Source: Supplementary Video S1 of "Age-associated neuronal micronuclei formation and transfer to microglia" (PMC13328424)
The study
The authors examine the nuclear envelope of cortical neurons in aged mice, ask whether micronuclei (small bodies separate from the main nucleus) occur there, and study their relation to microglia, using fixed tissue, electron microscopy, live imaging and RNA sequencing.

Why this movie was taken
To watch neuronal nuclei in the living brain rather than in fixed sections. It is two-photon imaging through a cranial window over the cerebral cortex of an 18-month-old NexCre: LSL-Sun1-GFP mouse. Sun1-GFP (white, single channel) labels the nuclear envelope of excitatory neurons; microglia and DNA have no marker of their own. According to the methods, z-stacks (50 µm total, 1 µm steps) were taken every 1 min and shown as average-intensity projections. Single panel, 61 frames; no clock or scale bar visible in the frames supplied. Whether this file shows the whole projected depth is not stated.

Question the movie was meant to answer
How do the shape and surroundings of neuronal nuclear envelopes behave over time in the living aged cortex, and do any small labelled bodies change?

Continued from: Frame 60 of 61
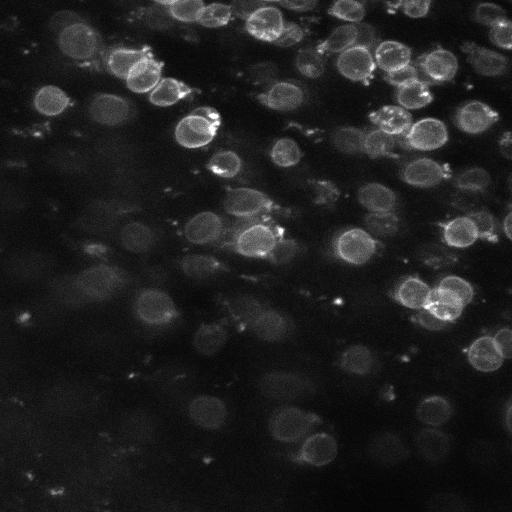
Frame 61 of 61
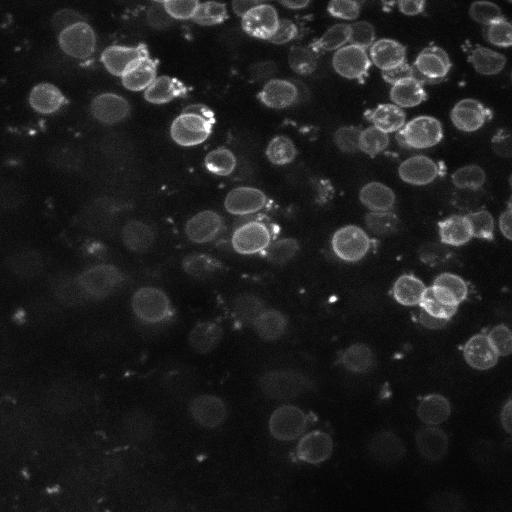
The neurons finish the recording with closed, smooth Sun1-GFP envelopes as the tissue settles. The oval nucleus loses its taper within the minute, and the granules at its pole separate into small bodies just beyond an unbroken rim, confirming that brain motion, not traction on the envelope, had distorted it. The small nucleus standing alone regains its looped interior, so those folds, or granules held against it, had not been smoothed away. A dim neighbour again shows a pointed tip, making a lasting local feature likelier than a motion streak.

The loose cluster resolves into many fine granules in the same place, without a clear nuclear rim. A lipofuscin-laden cell body whose nucleus lies at another depth is one possibility; debris or material inside an unlabelled microglial cell are others. Across the hour, nuclear shapes and most granule caps persist, without clear budding, transport or clearance. Slower or rarer events remain possible, and Sun1-GFP alone cannot establish which granules are micronuclei.

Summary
Sun1-GFP in excitatory neurons marks the inner nuclear membrane, where Sun1 is known to link lamina to cytoskeleton. From frame 1 to 61 (about 60 min), most nuclei that stay in view keep smooth, closed envelopes, and many keep granules clustered at one pole. Repeated brain motion blurs, doubles or realigns outlines (for example around 11, 17, 32, 50 and 58-59 min). These changes reverse within minutes, so they are not division or fusion. Several internal lines and spots return after blur, as expected of lasting envelope folds, surface grooves or closely held granules. Stability fits earlier imaging of Nex-Cre;SUN1-GFP visual cortex, where nuclei in mice over two years old were more often infolded but changed shape less than young ones (PMC10497821). From frame 26 to 40 the whole field dims by about 40%, then returns to its starting level within one minute at frame 41; nuclei, granules and background change together, so this is illumination or light collection, not biology. Relative to the field, several dim nuclei fall to about half to two thirds of their early signal by the end, while one capped nucleus doubles and the spotted nucleus gains a rim. Slow drift in depth, perhaps with some bleaching, explains this, and neuronal loss cannot be inferred. Overall, the envelopes are stable over an hour, with granules probably retained in perinuclear cytoplasm.

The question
Partly answered. Envelope shape is stable: frames 1, 13, 26, 44 and 61 show persistent closed ovals, and frames 51-52 and 60-61 show apparent doubling or tapering reversing. Small labelled bodies mostly stay beside the same nuclei; the loose cluster also remains, changing in compactness and dimming late. I saw no clear budding, directed transport or clearance, but brain motion could hide small or brief events. The surroundings are answered poorly, because microglia are unlabelled. Whether any body is a micronucleus is unanswered without DNA. Lysosomes, ER-retained Sun1-GFP or lipofuscin remain alternatives; in one study 84% of cortical neurons were autofluorescent at 18 months, and lysosomes of microglia and other glia were too (PMC10067636).

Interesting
1. Granule caps often occupy the same side of neighbouring nuclei (frames 1, 26, 61). This could reflect shared neuronal polarity, with lysosomes or lipofuscin gathered toward a dendrite base. By eye roughly two thirds of the clear caps point to one side, but crowding makes angles hard to measure here, so the bias is suggestive only. Test: measure cap angles in 3D with dendrite, LAMP1 and spectral autofluorescence imaging, including GFP-negative mice.

2. Some nuclei have a pointed tip, visible both early and late (frames 5, 44, 61). It could be envelope drawn out by nesprin links, a stalled bud, or an abutting granule. Confidence is fairly high that it persists, low on mechanism. Test: correlative electron microscopy with DNA and lamin B1 labelling, then disruption of nesprin links.

3. Granules without a visible nucleus need not be remnants. The spotted neuron shows only scattered granules at first, and its rim clears gradually around them (frames 1, 16, 34, 61), probably as its depth drifts into view. The loose cluster, by contrast, remains after the dim nucleus beside it has faded (frames 1, 44, 61). It could be the cap of a cell at another depth, a neuronal remnant, or material inside a microglial cell. Confidence in any one is low. Test: deeper, motion-corrected stacks with labelled microglia and DNA.

